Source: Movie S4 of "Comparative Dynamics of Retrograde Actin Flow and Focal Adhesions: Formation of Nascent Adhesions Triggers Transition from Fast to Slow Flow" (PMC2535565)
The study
The authors film cultured fibroblasts and melanoma cells as they spread on a surface, and examine how the movement of the actin network from the cell edge towards the centre (retrograde flow) relates to focal adhesions. They distinguish the lamellipodium, at the outer edge, from the lamellum, between it and the cell body.

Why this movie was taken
It is a drug test of what drives the flow. A spreading Swiss 3T3 mouse fibroblast is filmed before and after adding HA-1077, a rho-kinase inhibitor used to reduce cell contractility (30 µM in the matching figure). Single panel, enhanced phase contrast, background-subtracted, greyscale; no fluorescent marker. Images every 6 s for 15 min 30 s; drug added at 5 min 40 s. The label "HA-1077" is absent from the first frame and present in the last, presumably marking the drug period. Field of view 51 × 38 µm; no scale bar or clock seen in the supplied frames.

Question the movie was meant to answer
Does the inhibitor change the cell's shape, its internal structures or the retrograde flow, and if so, where and when?

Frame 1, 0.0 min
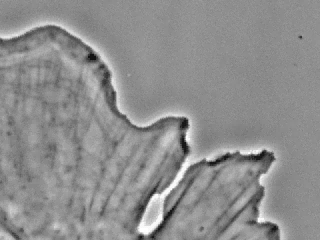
A spreading Swiss 3T3 fibroblast advances by polymerising actin against the membrane of its lamellipodium. Polymerisation pushes the membrane outward, and the same network slides back toward the cell body as retrograde flow. In fibroblasts generally, the faster flow in the lamellipodium is attributed largely to polymerisation, and the slower flow in the lamellum to myosin II contraction. Rho-kinase sustains that contraction by keeping myosin light chain phosphorylated, so HA-1077 should show how much of the flow, and of the cell's shape, depends on it.

Before the drug, the cell looks spread and under tension. Straight, phase-dense bundles, probably stress fibres, run through the lamellum toward the edge, and the margin curves inward between projecting corners, as expected where contractile actin pulls between adhesions; the adhesions themselves are unlabelled. The broad lobe carries a smooth rim outside a paler band parallel to the edge, probably lamellipodium meeting lamellum. Across the narrow cleft, the neighbouring lobe, probably part of the same cell, has a jagged, dense margin, which suggests ruffles: lamellipodium folding up where it has not held to the substrate. Phase contrast reports local thickness and density, and a single frame cannot reveal flow, so its speed must come from structures tracked over the coming minutes.

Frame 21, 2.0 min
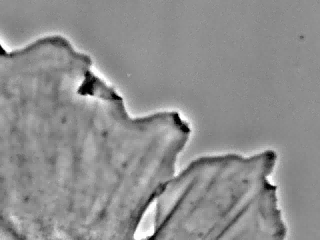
Before any drug is added, the fibroblast carries its lamellar network steadily inward while its lamellipodium cycles between holding, folding and re-extending. Granules and fine texture drift from the edge toward the cell body at about 0.9 µm/min in the broad lobe and 0.7 µm/min around the thick bundles, while the middle corner holds its place. This is baseline retrograde flow, the movement that myosin contraction is thought to sustain in the lamellum.

The broad lobe's rim carries only small folds for about a minute. Dense folds then break up its margin, and within another 40 s the crest and shoulder have withdrawn roughly 2 µm, with one thick fold carried inward. Weakly attached lamellipodium probably loses its grip and is swept back. The fold outruns the lamellum, so its speed is not a measure of lamellar flow.

The neighbouring lobe does the reverse: its jagged margin smooths, supporting the ruffle reading, and its outer flank fills an indentation. Lamellipodia also close the outer part of the cleft. The projecting corners barely move, as expected if adhesions anchor them. Stress fibres persist, and local retraction and ruffling are baseline behaviour.

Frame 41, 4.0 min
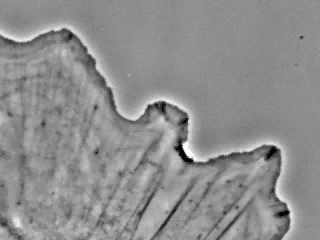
The fibroblast is still undrugged and is rebuilding its margin, re-extending where it folded and sealing the cleft between its lobes. The thick fold on the broad lobe flattens within about 40 s, and a continuous lamellipodial rim replaces it, so that withdrawal was reversible. The crest then regains about 1 µm.

The cleft narrows until about 3.3 min and is gone by 3.7 min, leaving a pale, probably thin sheet between dense bundles. Most likely lamellipodia spread across the gap and merged, which strengthens the view that both lobes belong to one cell, although phase contrast cannot exclude overlap. The corner beside the cleft cycles faster: its fold flattens, another forms by 3.3 min, and folding then shifts to its cleft-side flank while its tip rounds outward.

Behind this moving margin the lamellum keeps flowing inward, at about 1.0 µm/min in the broad lobe and 0.6 µm/min around the thick bundles, much as before. Edge protrusion and inward flow therefore run together, as expected if polymerisation at the rim outpaces the network's retreat. Straight bundles persist with strong contrast, so the contractile architecture looks intact before HA-1077.

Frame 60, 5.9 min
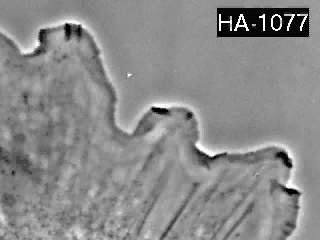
Nearly all of this interval is still baseline: the HA-1077 label appears only in its last frame, and the remodelling began earlier. The lamellum flows inward at about 1.0–1.2 µm/min, at least as fast as before, so flow was not already running down when the drug arrived.

The broad lobe pushes out a wider lamellipodium from 5.0 min, advancing its crest by roughly 1 µm. On either side of that crest the margin withdraws 2–3 µm into concave bays. The bay toward the middle corner deepens steadily through most of the interval, probably because flow and contractile bundles still pull on margin that is weakly held between adhesions.

The other lobe ruffles more strongly. Dense folds run along its outer margin by 5.0 min, the edge partly collapses, and a smooth rim is rebuilt by 5.9 min. Folds also pass from the middle corner's tip down its flank, which fills in behind them.

Thick stress fibres remain dense. The broad lobe's fine bundles soften from about 4.8 min, before the drug, so focus probably explains that. No response can be assigned to rho-kinase inhibition yet.

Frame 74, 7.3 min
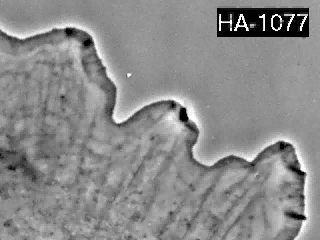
About a minute and a half into HA-1077, the fibroblast's contractile lamellum is already changing while its rim carries on. Around the thick bundles, inward drift of granules falls from about 1 µm/min to roughly 0.2 µm/min; the broad lobe still flows, but more slowly. Between about 6.4 and 6.8 min the bundles beside the former cleft lose most of their contrast. They do not regain it when fine detail sharpens again at 7.0–7.3 min, and granules around them stay as numerous, so focus alone cannot explain the loss. Falling myosin activity, as light chain loses phosphate, would probably slow the flow and loosen the bundles together.

Polymerisation clearly continues. The broad lobe's crest collapses into a thick fold by 6.4 min, which drifts roughly 2 µm inward over the next half minute and vanishes by 7.1 min while new lamellipodium extends ahead of it. The other lobe's margin caves in, a fold detaches inward by 6.8 min, and a smooth, scalloped rim replaces it. These are baseline behaviours. The bays flanking the broad lobe fill by about 2–3 µm, which could reflect weaker inward pull, though earlier retractions also reversed.

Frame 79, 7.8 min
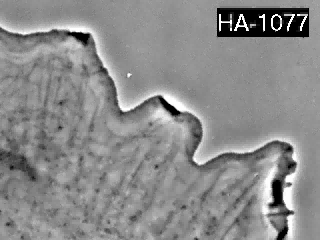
About two minutes into HA-1077, the fibroblast can still collapse its lamellipodium abruptly. The outer lobe's scalloped margin starts folding at its corner by 7.4 min, and within about 20 s the fold has spread along the flank as one thick, dense ridge, drawing the edge back roughly 2–3 µm. Loss of one stretch of attachment probably loads the next, so release travels along the margin. Polymerisation recovers quickly: by 7.7–7.8 min, new lamellipodium bulges from the corner, and thin projections span the collapsed flank, either microspikes or retraction fibres.

Meanwhile the bay between the broad lobe and middle corner fills by about 2 µm, the dip beside the outer lobe flattens, and the middle corner widens on its cleft-side flank. Spreading into concave margins fits weakening inward pull, though baseline bays also refilled.

The lamellum supports weakening more directly. Granules around the bundles creep inward at only about 0.2–0.3 µm/min and those in the broad lobe at about 0.7, against roughly 1 before the drug. Bundles are still recognisable beside the outer lobe's tip, but those near the former cleft remain thin and faint among sharp granules, so part of the contractile array has probably loosened.

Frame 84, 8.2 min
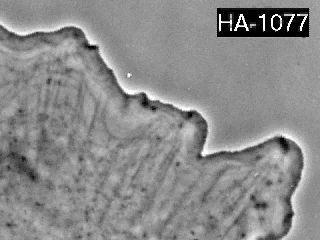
About two and a half minutes into HA-1077, the fibroblast is filling its collapsed and concave margins faster than it loses new ones. On the outer lobe, the thick ridge breaks into clumps within seconds and these move inward, while a smooth lamellipodium replaces the flank by 8.0–8.2 min, advancing roughly 3 µm. Such speed probably combines polymerisation with unfolding of slack membrane; the leftover clumps then nearly stall.

The bay beside the middle corner advances almost 3 µm, so the margin now runs nearly straight there. The pale curved band tracing the old bay stays behind, consistent with edge protrusion without matching advance of the lamellum. The corner's thick fold meanwhile flattens into small ruffles, and the notch beside the outer lobe also shallows.

These concavities fill while lamellar flow is slow, about 0.2–0.3 µm/min around the bundles, so less of each protrusion is being drawn back. That strengthens the case for reduced inward tension, though recovery from baseline cycling remains possible. Bundles persist but are clearly weaker than before the drug, now in the outer lobe too, so relaxation and thinning appear to proceed together.

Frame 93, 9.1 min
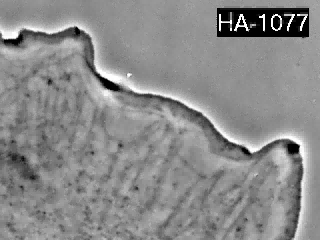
About three and a half minutes into HA-1077, the fibroblast is spreading sideways into its deepest concavity while still collapsing elsewhere. The middle corner stops being a corner: its ruffles smooth out by 8.5 min, and its cleft-side flank extends a broad lamellipodium that advances roughly 4 µm into the notch, leaving a continuous convex margin. Anchorage or tension at that notch has probably eased, letting polymerisation fill it. On the outer flank, the leftover clumps fade by 8.5 min and the indentation fills.

Two folds travel laterally along the margin: one from the outer lobe's tip toward the notch, the other down the broad lobe's shoulder, where the edge then pulls back 2–3 µm. Local detachment probably spreads along the rim. This new bay shows that lost concavity alone is weak evidence, since polymerisation-driven flow of unattached lamellipodium can still drag margin back.

The lamellum behind is much quieter, with granules drifting inward at about 0.3 µm/min around the bundles and 0.5 µm/min or less in the broad lobe. Stress fibres remain visible, some slightly clearer than a minute ago, but far weaker than before the drug. Slowing has therefore come with partial, not complete, loss of bundles.

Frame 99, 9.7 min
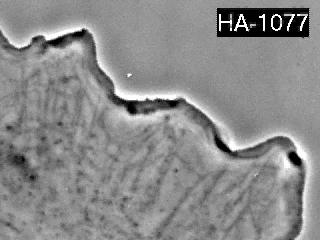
About four minutes into HA-1077, the fibroblast loses and rebuilds lamellipodium in folds that travel along its edge. The fold on the broad lobe's shoulder slides about 5 µm toward the former middle corner while smooth lamellipodium refills the margin behind it. Another leaves the notch and climbs the corner's opposite flank, followed by new protrusion from the outer lobe, so the notch itself shifts roughly 3 µm. Both move at about 6–8 µm/min, probably because detachment at one point loads the neighbouring attachments while polymerisation restarts where the fold has passed.

The middle margin is thus eroded from both sides, and between 9.5 and 9.6 min one span collapses into a thick ridge. The broad lobe's crest folds similarly, its far side withdrawing about 2 µm. The broad convex margin I linked to eased tension was therefore transient, weakening that inference. Stress fibres persist, and this rim movement is lateral, so it does not measure retrograde flow in the lamellum.

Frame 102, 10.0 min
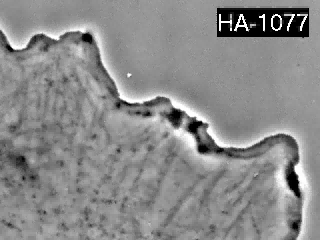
A little over four minutes into HA-1077, the fibroblast loses a whole stretch of lamellipodium almost at once. The fold climbing the former middle corner lengthens gradually until 9.8 min, then by 9.9 min dense ridge runs over the corner, extending roughly 6 µm farther in seconds. That outpaces the 6–8 µm/min I measured earlier, so attachments along this span probably failed nearly together, after erosion from both sides had left them carrying more load. By 10.0 min the ridge has broken into clumps, and thin lamellipodium already separates some of them.

Elsewhere the same cycle is in recovery. The thick folds on the broad lobe's crest and the middle margin thin out as smooth rim bulges ahead of them. On the outer lobe, a fold slides about 3–4 µm down the flank while lamellipodium rounds out behind it.

Polymerisation therefore remains vigorous although the lamellum has slowed. The outer lobe's already weakened stress fibres hardly change during the collapse, so this event is confined to the rim and needs no burst of contraction behind it.

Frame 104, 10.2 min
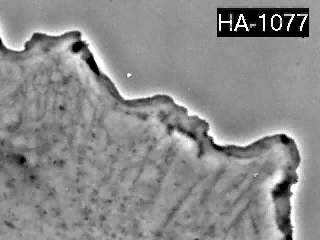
The fibroblast's outer lobe now loses its flank much as the middle corner did. Within about 6 s, the fold that had been sliding down the flank joins a second dense patch farther along, forming one thick ridge, and the edge draws back roughly 1–2 µm. Lamellipodium caught between two folds has probably lost its remaining attachments nearly together. By 10.2 min the ridge's upper end has swung about 2 µm inward and a paler gap has opened in the flank, with a ragged new edge ahead.

On the middle corner, polymerisation has already rebuilt a narrow lamellipodium. The clumps thin into a ragged line slightly farther inward, probably ruffle remnants left behind the new rim. The broad lobe's crest fold lengthens down its shoulder, then splits as the margin withdraws 1–2 µm.

The nearby stress fibres stay in place, so these collapses still look confined to the rim. Four and a half minutes of HA-1077 have not stopped ruffling or rapid inward folding, neither of which measures lamellar flow.

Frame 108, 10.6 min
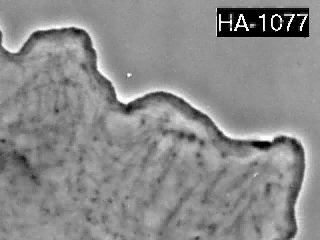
The fibroblast is rebuilding lamellipodium along nearly all of its margin, about five minutes into HA-1077, so the recent collapses were reversible. On the outer lobe's flank, the ragged edge becomes a smooth rim while the thick ridge thins, drifts about 1 µm inward and nearly stalls by 10.5 min. On the middle corner, clumps shrink to a row of dots that barely move as a convex rim grows ahead, supporting the ruffle-remnant reading.

Remnants probably stop where they rest on the lamellum, which has itself almost halted: granules there now drift inward at no more than about 0.2 µm/min, against about 1 µm/min in the same cell before the drug. The timing fits loss of rho-kinase-dependent contraction.

Folds still travel along the rim. The broad lobe's fold runs down its shoulder into the bay, with lamellipodium refilling behind. The outer lobe's tip fold slides toward the notch at roughly 6 µm/min, then covers about 2 µm in the last 6 s, probably through abrupt loss of attachment. The notch meanwhile fills by 1–3 µm. Stress fibres remain recognisable, though fainter than a minute ago.

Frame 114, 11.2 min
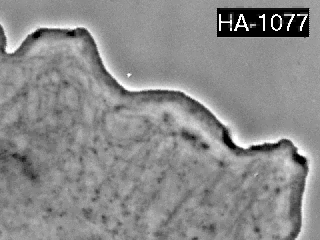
About five and a half minutes into HA-1077, the fibroblast fills its inner bay while folds keep circulating on the outer lobe. The fold in the bay flattens by 10.8 min, and the margin then advances roughly 2 µm, leaving a smooth, shallow curve from broad lobe to middle corner. Polymerisation has probably outrun inward pull there, but similar gains have reversed before.

The notch fold climbs the middle corner's flank at about 9 µm/min, slightly faster than earlier folds. A separate fold arises at the outer lobe's tip by 10.7 min, covers the crest within seconds, then breaks up around small projections. One remnant slides onto the outer flank while another spreads toward the notch, so detachment can apparently spread both ways.

Behind the middle corner's new rim, the dots merge into fewer clumps that hardly move inward, as expected on a lamellum whose drift has dropped to about 0.2 µm/min or less. Stress fibres thin again: the outer lobe's lose further contrast between 10.6 and 11.2 min while granules among them remain distinct. Softer focus at 11.2 min may add to this, but the decline began earlier, so gradual loss of bundles is likelier than focus alone.

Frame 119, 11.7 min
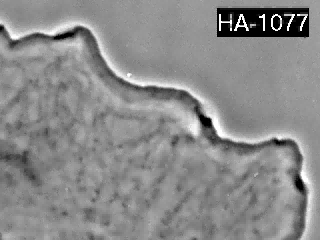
About six minutes into HA-1077, the fibroblast is still passing detachment along its rim, with two folds running away from the outer lobe's tip in opposite directions. One climbs the middle corner's flank and the other descends the outer flank, each covering about 4–5 µm at roughly 8–9 µm/min. Smooth lamellipodium reforms behind both, and the ruffled margin between them flattens by 11.6 min. This strengthens the view that detachment spreads both ways, probably with each failed attachment loading the next while polymerisation rebuilds the released edge.

The far side of the broad lobe fills its bay by about 2 µm as the adjoining crest sinks about 1 µm, so gain and loss remain neighbours. The inner bay gains another micrometre.

The clumps behind the middle corner fade almost in place, probably as ruffle remnants disassemble or flatten; other granules in the lamellum still move only slowly inward. Stress fibres do not recover their contrast at 11.3–11.4 min even as small granules sharpen, and only a few faint lines remain beside the outer lobe. The lasting loss of bundles now looks like a drug response, although focus still adds short-lived changes.

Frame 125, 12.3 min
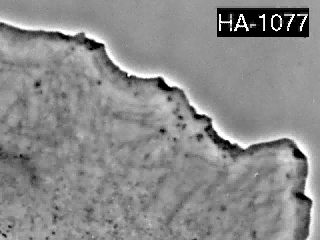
The fibroblast, about six and a half minutes into HA-1077, is losing the middle margin's lamellipodium again from both sides. One fold climbs the former middle corner, straightens into a tall ridge by 12.0 min, then fragments at 12.1–12.2 min as ragged new lamellipodium protrudes ahead. Another runs from the outer lobe's tip toward the notch at roughly 11 µm/min and spreads along the notch as a clumped ridge by 12.3 min, with smooth rim refilling behind. The broad lobe's fold crosses its crest while the far bay fills by about 2 µm. Several margins shift together at the end, so a short recording gap is possible.

Sharper focus then reveals dots across the cell. Those behind the broken ridge are probably partly ruffle remnants; the rest may be organelles. One dense dot there drifts inward about 1 µm in 30 s, faster than even the undrugged lamellum, so it was probably swept along with collapsing rim or transported as a vesicle rather than carried by lamellar flow. Despite the sharper focus, stress fibres are hardly visible beside the middle corner and remain only as faint lines in the outer lobe, so their loss is not a focus effect.

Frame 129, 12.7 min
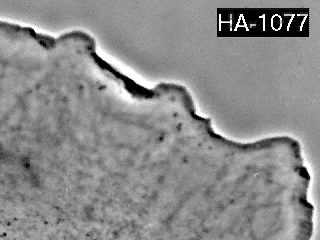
Seven minutes into HA-1077, the fibroblast is losing the lamellipodium of its inner bay to detachment arriving from both ends. One fold descends from the broad lobe's shoulder and another runs toward it from the middle corner, at roughly 8–10 µm/min. By 12.6 min only a short stretch separates them. Within seconds they join into one thick ridge about 12 µm long, with the margin withdrawn 1–3 µm. The last attachments probably failed together under the combined load, which undoes the bay's recent gain and weakens it as evidence of relaxed tension.

Polymerisation rounds out new lamellipodium behind both folds, and the notch's clumped ridge disperses as a smooth rim replaces it. Other folds move away along the broad lobe and outer flank.

Close behind the middle margin, the dense dot and another nearby move about 1 µm inward in 24 s. That is two to three times the undrugged lamellar rate, whereas granules deeper in the lamellum creep at about 0.3 µm/min. These dots therefore probably move with the detached rim, not with the slowed lamellum. The outer lobe's stress fibres persist only as faint lines.

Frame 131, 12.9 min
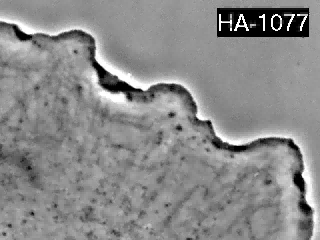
The fibroblast, just over seven minutes into HA-1077, is sweeping part of its detached inner bay backward while rebuilding the rest. Within about 12 s the ridge's broad-lobe half swings inward roughly 2 µm and opens into two dense strands around a paler gap, probably a folding sheet of free lamellipodium. Its middle-corner end instead disperses into small remnants as new lamellipodium spreads from that corner, shortening the ridge to about 9 µm. The new rim probably re-adheres from its attached side. Elsewhere, folds slide along the broad lobe and down the outer flank, and another moves about 3 µm into the notch.

Such rapid backward folding shows that unattached rim can still be driven inward. Since the lamellum behind has slowed to a fraction of its undrugged rate, polymerisation and membrane tension are more likely drivers here than strong contraction. Dots behind the middle margin disagree: one stays put, one shifts about 0.5 µm mainly sideways, and the earlier dense dot fades. Twelve seconds is too short to judge slow flow from them. Faint lines remain in the outer lobe where thick stress fibres stood.

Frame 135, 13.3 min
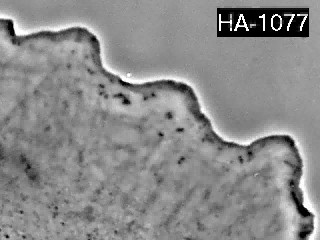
The fibroblast, about seven and a half minutes into HA-1077, rebuilds most of its collapsed margin at once. In the inner bay the folded ridge keeps moving inward by about 2 µm until 13.1 min, then stalls and breaks into clumps. Meanwhile lamellipodium forms ahead of it, ragged at first and smooth by 13.3 min. The fold probably slows where it comes to rest on the lamellum, so most of its travel reflects free membrane folding back rather than steady lamellar flow.

The step on the middle corner's flank fills after its fold fragments at 13.1–13.2 min, leaving small remnants beside the notch. On the outer flank, two dense patches first join into one ridge; smooth rim then returns above it.

The nearest dots shift by no more than about 0.5 µm in some 25 s, which would still allow flow at the undrugged rate. Averaging many granules is more telling: those deep in the lamellum move inward at only about 0.3–0.5 µm/min, while some close behind the rim reach 0.7–0.8. Network made at the edge therefore probably still moves back a short way before it stalls. Bundles are thin, faint lines in the outer lobe and almost absent near the middle corner.

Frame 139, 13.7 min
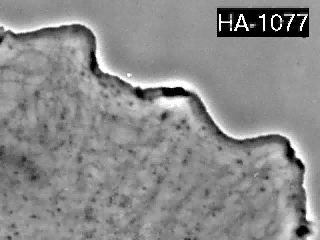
About eight minutes into HA-1077, the fibroblast starts a new fold in its just-rebuilt inner bay, and detachment spreads from there both ways. By 13.5 min one fold runs up the broad lobe's shoulder and the other heads toward the middle corner, with smooth lamellipodium refilling between them. The second lengthens by about 3 µm in 12 s toward a dense fold that hardly moves on the corner's far shoulder. By 13.7 min the crest between them has collapsed into one ridge, flattening the corner by roughly 1.5 µm, probably because its last attachments gave way under the shared load.

Polymerisation still fills the notch by about 1 µm, while folds slide down the outer flank.

The bay's clumps fade almost in place. One dot near the rim shifts about 0.8 µm, mostly sideways, and its neighbour barely moves, so motion there is not uniform; deeper granules creep inward at about 0.3–0.5 µm/min. The bundles beside the former cleft have now almost disappeared, though granules around them are sharp and no more numerous than before. Their fading is therefore probably real loss of contractile bundles, not changed focus.

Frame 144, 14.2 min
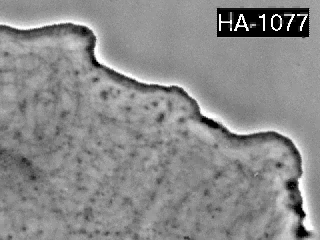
The fibroblast, about eight and a half minutes into HA-1077, releases the middle corner's cleft-side flank while rebuilding its crest. The ridge breaks up by 13.8 min, and its leading end runs about 5 µm down the flank in roughly 12 s, then only 2–3 µm over the next 18 s. This probably reflects near-simultaneous loss of several attachments, then slower peeling against firmer ones. The released flank withdraws about 2 µm. Behind the fold, ragged lamellipodium smooths by 14.1 min, and the clumps left inside shrink to dots almost in place.

Another fold drops down the broad lobe's shoulder after 14.0 min, and one slides down the outer flank and breaks into clumps, with smooth rim reforming behind.

The dense dot beside the old ridge moves about 0.5 µm, mainly sideways and early, then barely at all; granules deeper in the lamellum still drift inward, but only slowly. The region beside the former cleft has lost essentially all directional texture while its granules stay sharp, leaving faint streaks nearer the outer lobe's tip. Such a granular lamellum is what loss of tension-bearing bundles would leave behind.

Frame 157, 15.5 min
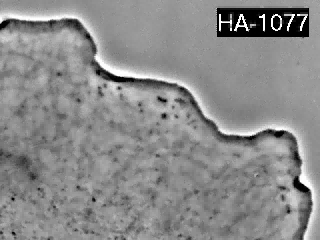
Almost ten minutes into HA-1077, the fibroblast still releases and rebuilds its lamellipodium. The inner bay's fold becomes a long ridge by 14.6 min; dense fold then appears on the middle corner and passes onto its cleft-side flank, while smooth rim refills the bay. A second fold follows from the broad lobe. The notch fold advances about 4–5 µm in 25 s, then disperses into dots.

On the outer flank, polymerisation replaces the clumped margin with smooth rim by 14.6–14.9 min. The dots left inside, probably ruffle remnants, shift by no more than about 0.5 µm in 35 s, whereas a new fold beside them descends at roughly 7 µm/min. Deep in the lamellum, granules average only about 0.3 µm/min inward, roughly a third of the undrugged rate, although some near the broad lobe's rim still reach about 1 µm/min. The slowdown therefore belongs mainly to the lamellum.

The thick bundles do not return. Only short, faint streaks remain beside the outer lobe's tip, and the rest is granular. In Swiss 3T3 cells another rho-kinase inhibitor likewise diminished stress fibres but slowed lamellipodial bead transport by only about 27% (PMC5299216). Rim cycling can evidently outlast most of the contractile array.

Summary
The fibroblast spreads by polymerising actin at its lamellipodial rim. Where the rim loses its grip it folds into ruffles that are carried inward, and new lamellipodium forms ahead. Before HA-1077 (0–5.7 min), straight bundles, probably stress fibres, ran through a lamellum that flowed inward at about 0.7–1.2 µm/min, behind concave margins and projecting corners. The rim already folded and recovered, and the cleft between the lobes had closed by 3.7 min, before the drug.

After addition, edge cycling continued to the end. Folds travelled along the margin at roughly 6–11 µm/min, and whole spans collapsed at about 7.4–7.8, 9.9, 10.2 and 12.6 min, then rebuilt. Between 7.8 and 15.5 min the deepest part of the inner bay advanced roughly 5 µm. The lamellum, by contrast, changed within one to two minutes: its flow slowed and its bundles lost most of their contrast, and by 14 min the region beside the former cleft was granular.

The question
Flow changes clearly, in the lamellum. Around the thick bundles it falls from about 0.7–1.0 µm/min to 0.2–0.3 µm/min within about a minute. The broad lobe slows more gradually, to about 0.7 by 7–8 min and 0.2 or less near 10–11 min, with slow drift of 0.3–0.5 µm/min later. Some granules just behind the rim still reach 0.7–1 µm/min, and ruffles still move inward, so the rim is affected far less.

Internal structure changes too. Bundles beside the former cleft fade sharply between 6.4 and 6.8 min, recover slightly, then all but vanish by 14 min; those in the outer lobe decline over several minutes. Granules stay equally numerous and often sharp, so focus does not explain it. Shape changes modestly: bays fill and corners soften, but the cell was already spreading before the drug and did not clearly spread faster afterwards. Together this fits rho-kinase-dependent contraction driving lamellar flow. The limits are one cell, no vehicle control, and a background correction that changes at drug addition; bundle loss comes after that change.

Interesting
Folds travel sideways and sometimes converge before a whole span collapses (12.6 min). Failed attachments may load their neighbours. I am confident of the movement, but not of its mechanism. Imaging paxillin with interference reflection, while varying adhesion strength, would test it.

Ruffling persists for almost ten minutes while lamellar flow and bundles decline. Rim folding may depend more on polymerisation and weak adhesion than on rho-kinase. In Swiss 3T3 cells, Y-27632 slowed beads on the lamellipodium by only about 27% (PMC5299216). In U2OS cells, by contrast, flow held steady until most tension was lost (PMC3726642), so the strong slowing here suggests deep inhibition. Phospho-myosin staining, a dose series and Arp2/3 inhibition could test this.

Folds often leave dense clumps that nearly stall behind the new rim, then fade or persist as dots (10.6, 13.3, 15.5 min). They may be ruffle remnants resting on slow lamellum, or endocytic vesicles, possibly macropinosomes; I am unsure which. Labelled actin, a membrane marker and fluid-phase dextran would distinguish them, and actin speckle tracking would show how far rim-made network travels before it stalls.

